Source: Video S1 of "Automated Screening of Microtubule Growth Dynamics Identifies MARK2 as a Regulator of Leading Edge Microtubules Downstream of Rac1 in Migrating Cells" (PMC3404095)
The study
The authors film the growing ends of microtubules in cultured human U2-OS osteosarcoma cells, track them with automated software, and use RNAi against microtubule-binding and regulatory proteins to look for factors that act downstream of the small GTPase Rac1.

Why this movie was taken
It is part of the basic description of how Rac1 activity relates to microtubule growth in these cells, before the RNAi screen. Three panels, labelled in the frames: left, control (non-targeting vector); middle, CA-Rac1 (constitutively active Rac1, G12V); right, DN-Rac1 (dominant negative Rac1, T17N). All cells express mKO-EB3, a fluorescent protein that binds microtubule plus ends only while they grow, so each bright comet marks a growing end. Greyscale, spinning disk confocal, one fluorescence channel; the BFP tag on the Rac1 mutants is not shown. One image every 3 s for 3 min; printed clock in min:sec. Scale bar 10 µm.

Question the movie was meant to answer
Does changing Rac1 activity alter how microtubules grow, and where and in which direction they grow in the cell?

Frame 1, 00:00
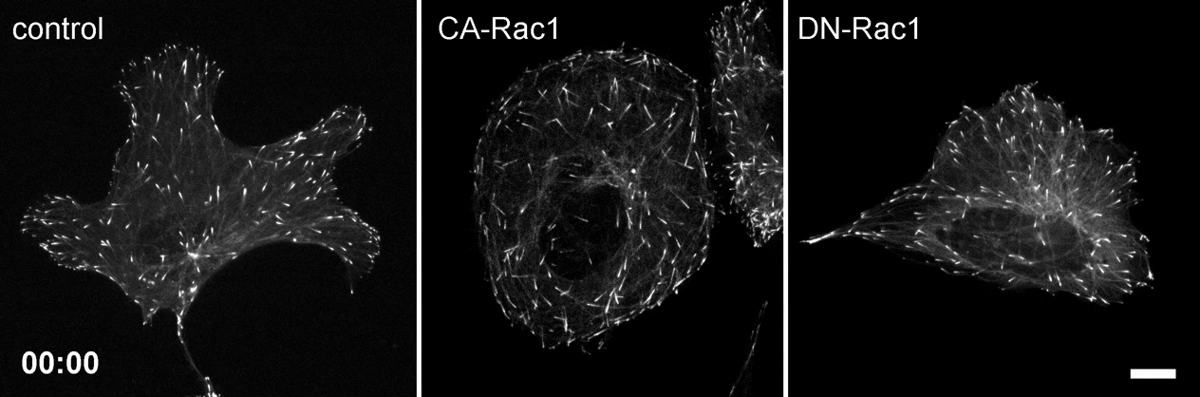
Microtubules in these U2-OS cells grow by adding GTP-tubulin at their plus ends, mostly outward from an organising centre near the nucleus, and switch stochastically to shrinkage. EB3 recognises the freshly assembled, nucleotide-dependent cap and falls off as it matures, so each mKO-EB3 comet is a growing end trailing the path it just took; shrinking and paused ends go unseen, while faint lattice binding outlines older microtubules. In other work, active Rac1 drives Arp2/3-dependent lamellipodia and, through Pak1, inhibits the microtubule destabiliser stathmin. The experiment asks whether locking Rac1 on or blocking its activation changes how, where and in which direction plus ends grow.

The control cell extends several protrusions, with comets crowded toward their tips and mostly aligned with their long axes. The CA-Rac1 cell is spread into a disc without a distinct front, as expected if Rac1 acts all around the edge; its comets look longer, and many lie along the margin rather than pointing at it. The DN-Rac1 cell keeps a broad fan and narrow tail, and its microtubules radiate from a dense focus beside the nucleus, with mostly radial comets in the fan. Longer comets probably mean faster growth or slower cap maturation, which one frame cannot separate.

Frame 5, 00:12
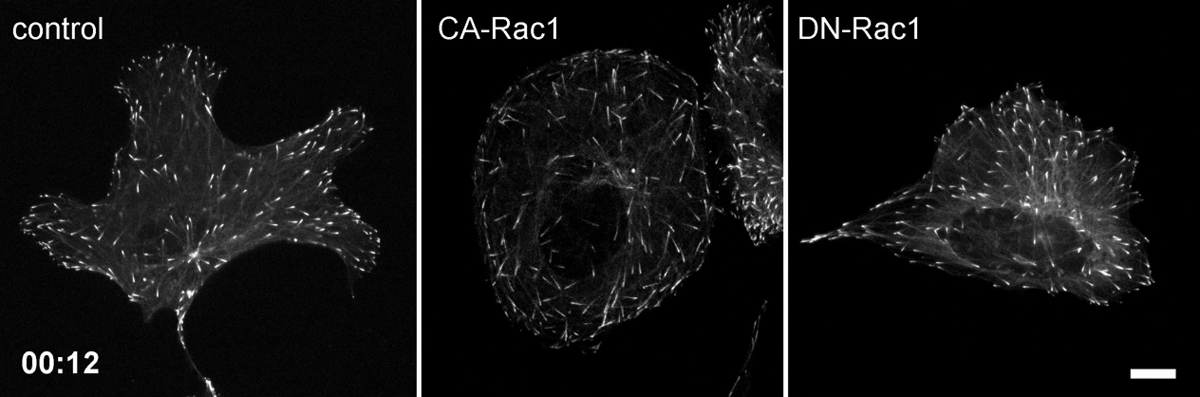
Microtubules elongate quickly while the cells around them barely change shape, so plus-end growth here does not depend on the edge visibly advancing over the same seconds. In the CA-Rac1 cell, two EB3 comets beside the nucleus advance about 3-4 µm in 12 s, roughly 15-20 µm/min, on nearly straight courses without a visible catastrophe. Across each whole cell, followed ends grow at a median of about 17 µm/min in CA-Rac1, 20 in the control and 22 in DN-Rac1. The longest comets therefore sit on the slowest ends. In interphase epithelial cells comet length rises with growth rate (PMC13322201), so faster growth does not explain the long comets; slower cap maturation or more bound EB3 probably does.

Many ends near the margin run almost parallel to it, and this holds in all three cells, so turning along an edge does not require locked-on Rac1. The bright spot beside the CA-Rac1 nucleus stays put, so it is not a growing end; it could be a centrosome or an aggregate. This cell's whole EB3 signal drops by about a quarter, far more than its neighbour's, probably a small focus shift.

The control keeps a compact perinuclear aster, consistent with centrosomal nucleation. DN-Rac1 ends grow mostly radially, so blocking Rac1 activation does not stop assembly.

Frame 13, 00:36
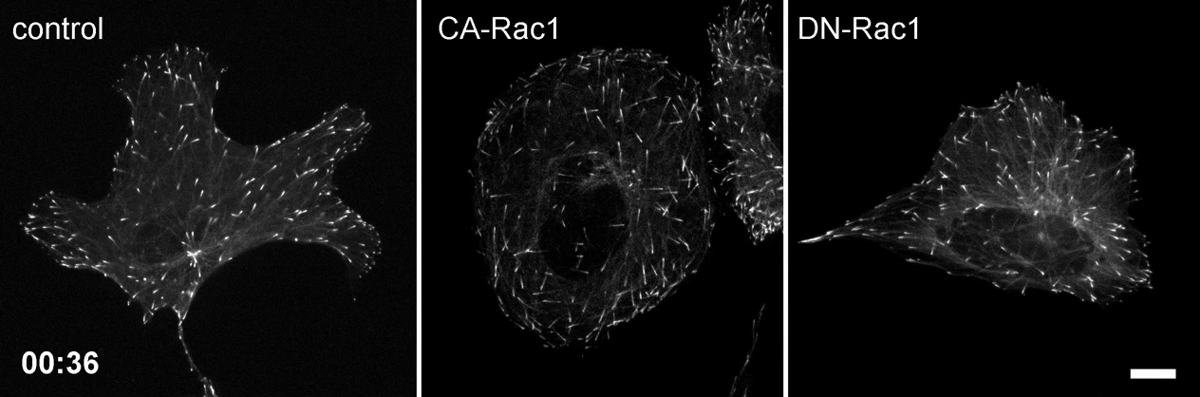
The three microtubule arrays are close to a steady state: individual ends turn over within seconds while the number and overall orientation of comets in each cell change little. At the median rates in this interval an end adds about 6-7 µm in the CA-Rac1 cell, 8 µm in the control and 9 µm in DN-Rac1, so most current EB3 comets mark newly assembled lattice. New starts or rescues must roughly replace ends that pause or shrink.

In the CA-Rac1 cell, a spray of ends that left the flank of the nucleus fans out toward the lower margin, so a perinuclear source is feeding the periphery there. Its signal stays dim through 00:30 without losing comets, so the dimming is not a loss of growing ends.

DN-Rac1 microtubules keep growing outward through the fan, and some cross above or below the nucleus. Many comets reach the margin, and by 00:36 several lie along its edge. Edge-parallel growth is therefore not exclusive to CA-Rac1: such comets occupy roughly half the perimeter of both the CA-Rac1 and control cells and somewhat over a third in DN-Rac1. Concave edges or cortical actin probably deflect ends too. The DN-Rac1 array arises from a diffuse perinuclear mesh, perhaps including Golgi nucleation or a centrosome out of focus, whereas the control retains a compact aster and directs growth along its protrusions.

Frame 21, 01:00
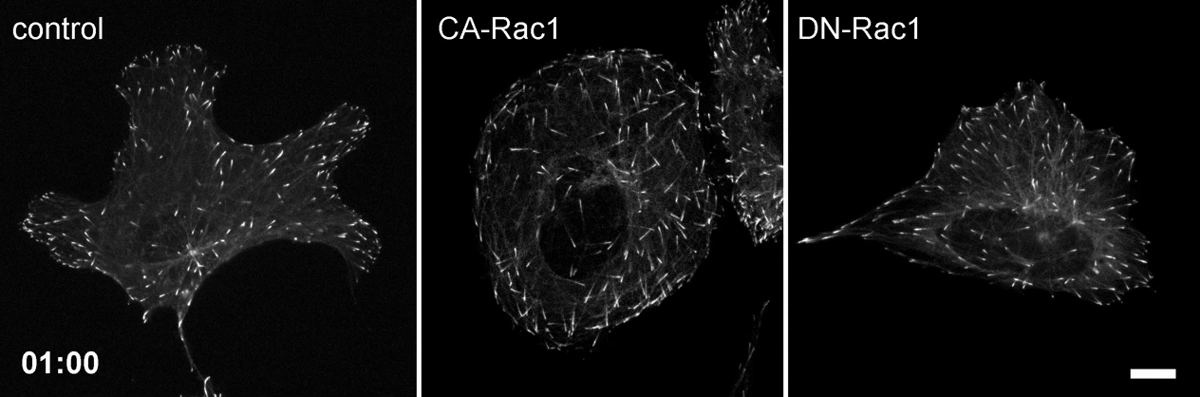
The CA-Rac1 cell keeps its microtubules growing slowly and in directions less uniformly outward than in the other two cells. Just under half of its followed ends point within 45 degrees of straight away from the perinuclear mesh, against about 80% relative to the sources in the control and DN-Rac1 cells. Median growth is near 15 µm/min, compared with about 19 and 24 µm/min. Across the nucleus, where background is low, one EB3 comet runs sideways nearly 5 µm between 00:45 and 01:00, just under 20 µm/min. A neighbour grows about 4 µm back toward the perinuclear mesh while another heads away from it, so some ends probably belong to microtubules that have curved around or were nucleated away from the centrosome. The slower pair shows that growth rate varies within one cell.

More comets appear beside that mesh by 00:57 and persist at 01:00, but the whole cell's EB3 signal is recovering from its earlier dip at the same time. Ends returning to the focal plane explain this at least as well as fresh nucleation or rescue.

The control aster still feeds its protrusions, and DN-Rac1 ends remain mostly radial in the fan, with shorter comets than CA-Rac1. All three outlines barely change, so these differences reflect established organisation rather than ongoing shape change.

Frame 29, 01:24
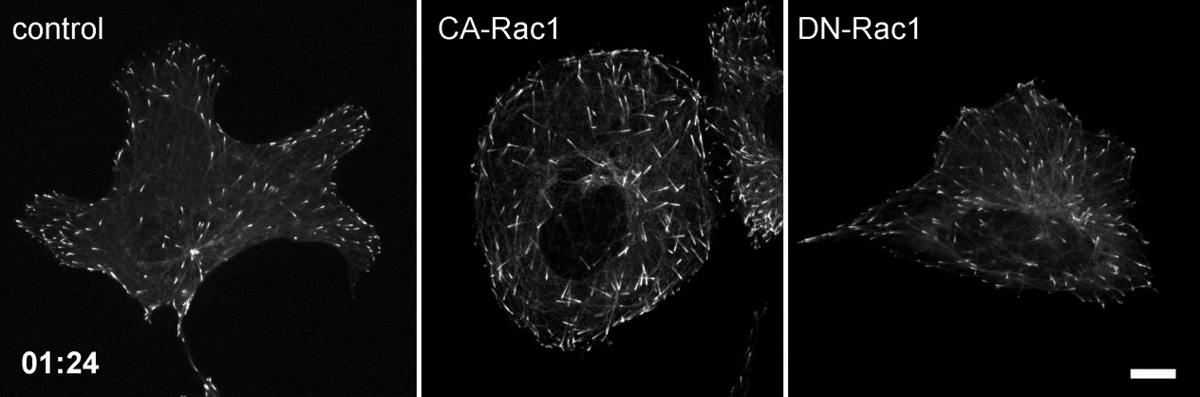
In the CA-Rac1 cell, microtubules again grow in file along the margin facing its neighbour. The route carried a similar file at 00:00 and then thinned; it has been refilling since about 00:50, and from 01:09 successive EB3 comets share it, leaving a faint continuous lattice line still occupied at 01:24. Most ends grow away from the upper corner, but a few run back toward it, so this margin holds microtubules of mixed polarity. Repeated use of the path suggests ends follow older microtubules or cortical actin, and favours continued growth after edge contact over immediate catastrophe. It does not show that Rac1 itself suppresses catastrophe.

Bright comets also gather around the perinuclear mesh, and one grows about 3 µm away from it between 01:12 and 01:24, near 15 µm/min. The whole cell's EB3 signal has also regained its starting level, so local nucleation or rescue there remains only possible. Comets over the nucleus meanwhile become sparse, probably as ends grow out, pause or shrink.

In the control, outermost comets in two protrusions lie about 1 µm farther out than at the start, hinting at slow protrusion, while its aster persists. DN-Rac1 microtubules keep their radial fan.

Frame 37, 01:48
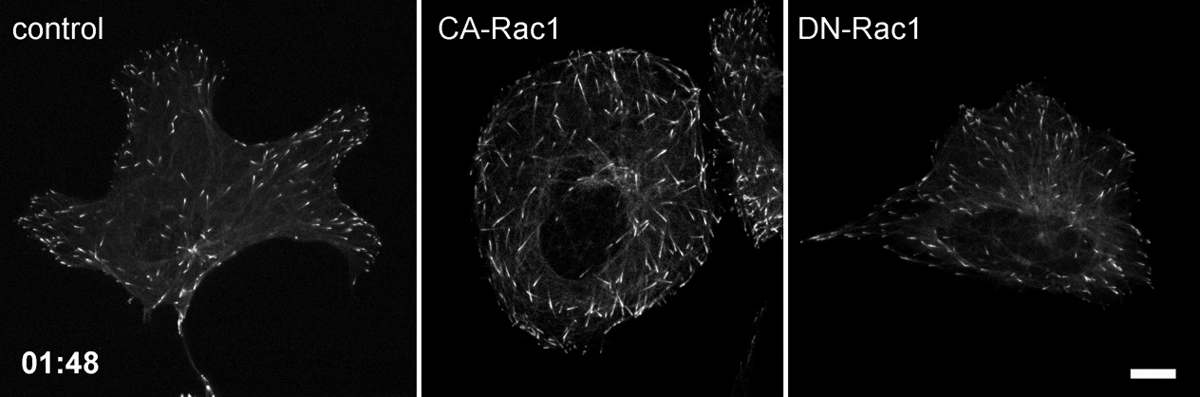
The CA-Rac1 cell's microtubules now spread from the flank of the nucleus, just below the perinuclear mesh. By about 01:33-01:39 EB3 comets there form a loose star pointing up, sideways and down past the nucleus, while comets persist around the mesh itself. Ends also sprayed downward from this flank in the first half minute, so it looks like a lasting source rather than a single burst. Constitutively active Rac1 therefore leaves a working radial source, and much of the disorder arises farther out.

Along the margin facing the neighbour, a long comet advances about 3.7 µm between 01:33 and 01:45, near 18-19 µm/min, following the path others used and running faster than most ends in this cell. At least one end nearby grows the opposite way. Sustained growth there strengthens the case for guidance along a bundle or cortical actin. Toward the opposite margin, many ends still approach the edge steeply.

The control aster keeps supplying ends, which stream lengthwise through one arm toward its tip. DN-Rac1 microtubules remain a radial fan, with little change in cell shape.

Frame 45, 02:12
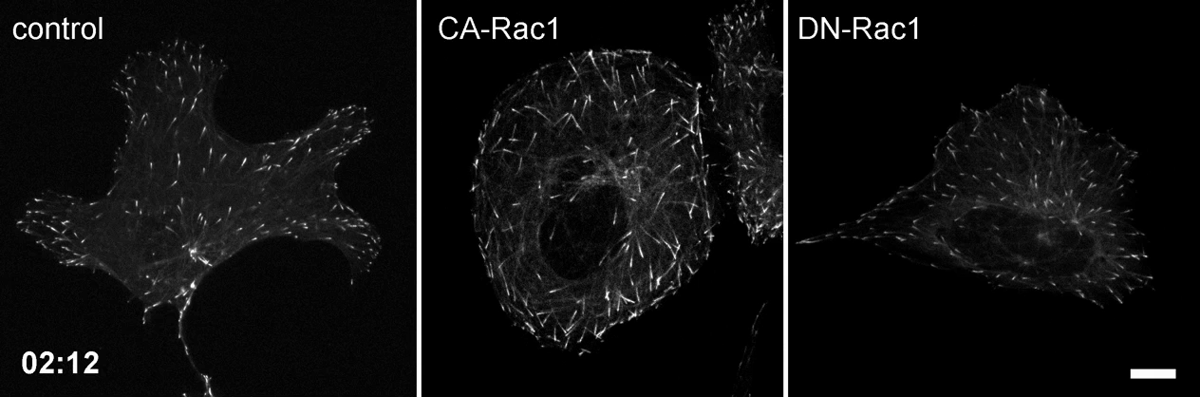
The CA-Rac1 cell sends another spray of microtubules from the region beside its nucleus, so the radial source seen at 01:48 is still active. EB3 comets just below the mesh form crossing pairs at 01:48, then diverge into a set of long, nearly straight comets running down past the nucleus by 02:12. The fan resembles the one that crossed the same cytoplasm before 00:36, which favours continued supply, although this supply may vary over time. Directions stay mixed farther out.

Along the margin facing the neighbour, ends keep growing in file. Others now approach this edge obliquely from inside, and comets accumulate at its upper corner. One end just inside the edge trails a faint arched lattice, suggesting that the microtubule bends as it nears the cortex. Such capture and deflection would feed the edge-parallel bundle, though the frames cannot separate cortical guidance from a mechanical barrier.

The control aster brightens with fresh ends around 01:54-02:06 and is fading back by 02:12, while comets still occupy its protrusions and thin tail. DN-Rac1 ends remain short and mostly radial, with some lined up along the tail; none of the cells reorganises its shape.

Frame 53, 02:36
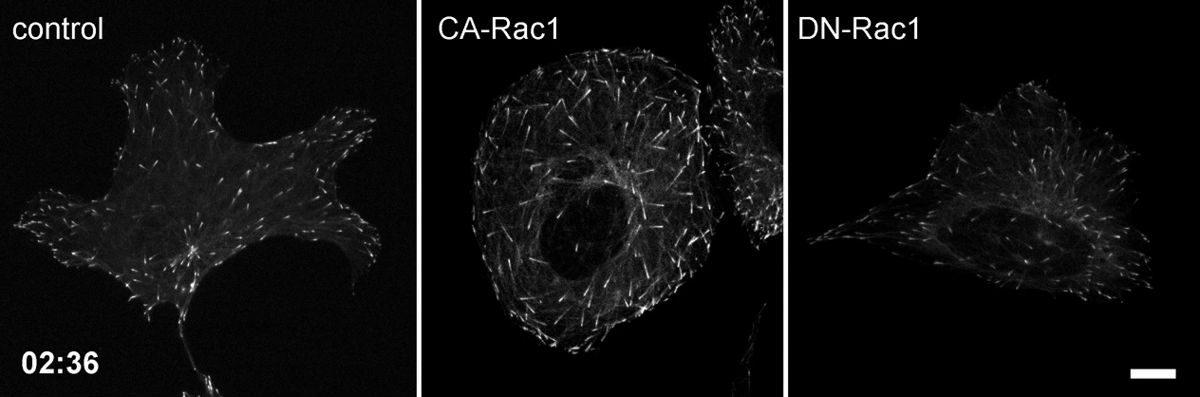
In the CA-Rac1 cell, microtubules keep emerging from the mesh beside the nucleus and diverge into a well-spaced fan as the earlier spray moves on toward the lower margin. From about 02:24, one plus end leaves the nuclear flank sideways and advances roughly 3 µm in 12 s, near 15 µm/min. Another grows down along the nuclear edge somewhat faster, while one over the nucleus covers only about half to two thirds of that distance, so growth rate varies within this cell too.

The file facing the neighbour thins into shorter, scattered EB3 comets, though ends still crowd its upper corner and some growth along the edge continues. The edge-parallel route is therefore probably used unevenly, as ends run out, pause or shrink.

Comets also become sparse in the control's thin tail, while its aster and protrusions stay supplied. In the DN-Rac1 tail, the outermost comets vanish almost together at about 02:27-02:30, leaving the foremost growing end some 3-4 µm closer to the cell body; by 02:36 fresh ends have already advanced about 2 µm back along the same line. Such fast loss and refilling suggests that ends at the tip stopped growing or shrank, rather than that the tail itself retracted. The DN-Rac1 fan remains radial.

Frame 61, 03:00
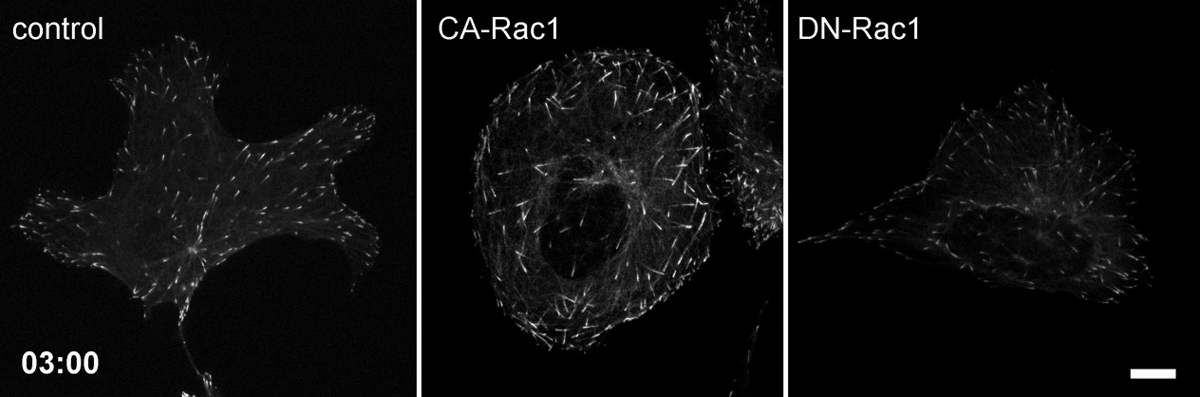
The CA-Rac1 cell's latest microtubules carry their growth from the nuclear flank into the outer cytoplasm. One EB3 comet travelling sideways covers nearly 7 µm in 24 s, about 17 µm/min, and joins others that now meet edge-parallel ends at steep angles beside the neighbour. Radial and edge-parallel growth thus overlap there, so the mixed directions probably arise where outward ends reach an established peripheral array. Ends over and beside the nucleus grow slightly more slowly, near 15 µm/min, perhaps partly because some climb or descend its curved surface.

The control aster sends a file of ends from its focus toward an arm between about 02:45 and 03:00, suggesting growth along a shared track.

Ends in the DN-Rac1 tail finish refilling it and reach their former limit by about 02:48, at roughly 12 µm/min since the gap at 02:30. That is a microtubule growth rate rather than a protrusion rate, so the tail itself probably never retracted; the fan stays radial. Growth speed stays ranked to the end, with medians near 15 µm/min in CA-Rac1, 20 in the control and 23 in DN-Rac1. This is a clear difference between these three cells, but one cell per condition cannot assign it to Rac1.

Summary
Microtubules in all three U2-OS cells add tubulin at their plus ends throughout the 3 min, and new starts or rescues roughly replace ends that pause or shrink, so each array renews itself while its layout persists. In the control, a compact aster beside the nucleus, probably the centrosome, supplies comets that run lengthwise into the protrusions; two protrusions creep outward by about 1.5 µm by 03:00. The disc-shaped CA-Rac1 cell has the longest EB3 comets (about 1.5 µm, against 1.1-1.25 µm) on the slowest ends. Its nuclear flank sprays ends outward before 00:36, at 01:39 and by 02:12. Files run along the margin facing its neighbour at 00:00 and again from about 00:50, mostly one way with some opposing traffic, and thin by 02:36. DN-Rac1 keeps a fast radial fan; the tip of its tail loses its comets at 02:30 and refills by 02:48. EB3 does not report shrinkage. Steady dimming in the control and DN-Rac1 cells is probably bleaching; the CA-Rac1 cell instead dims until 00:30 and recovers by 01:24, probably a focus change.

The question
For these three cells, yes; for Rac1 in general, only partly. Growth: median speed is about 15-16 µm/min with Rac1 locked on, 20 in the control and 22-23 with Rac1 blocked, stable throughout. Ends are followed for similar times, so CA-Rac1 ends add less length per run. They also slow most near the margin, to about 11 µm/min. Direction: about half of CA-Rac1 ends point away from the perinuclear source, against about 80% or more in the others, though relative to the nearest edge its interior ends point outward as often as in DN-Rac1. Place: edge-parallel comets occupy over half the perimeter in both CA-Rac1 and control and somewhat over a third in DN-Rac1, so edge-parallel growth alone does not mark active Rac1. One cell per condition cannot separate Rac1 signalling from cell shape or thickness, and cells vary; many cells must be tracked.

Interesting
1. The longest comets ride on the slowest ends (all times), although comet length normally rises with growth rate (PMC13322201). Slower cap maturation, more EB3 or a thinner, flatter cell could explain it. Confident of the contrast, unsure of cause. Compare comet decay length with speed at matched EB3 level across many cells.

2. CA-Rac1 ends reuse a marginal path in both directions (00:00, 00:50-02:12). They may follow older microtubules or cortical actin. Reuse: fairly sure; guide: unsure. Image tubulin with actin, then disrupt actin acutely; disc-shaped micropatterns would test whether shape alone suffices.

3. The CA-Rac1 cell's neighbour, imaged in the same field, grows its ends faster (about 20 µm/min) with shorter comets (about 1.1-1.25 µm). It may have less active Rac1, or differ in EB3 level, thickness or shape. Confident of the contrast, unsure of its cause, since BFP is not shown. Relate comet length and speed to BFP and EB3 intensity, cell by cell.

4. Comets at the DN-Rac1 tail tip disappear almost together and regrow along the same line (02:27-02:48). Ends there may undergo near-simultaneous catastrophe, perhaps from a mechanical push. Sure of the loss, unsure of shrinkage. Label tubulin and the membrane together.

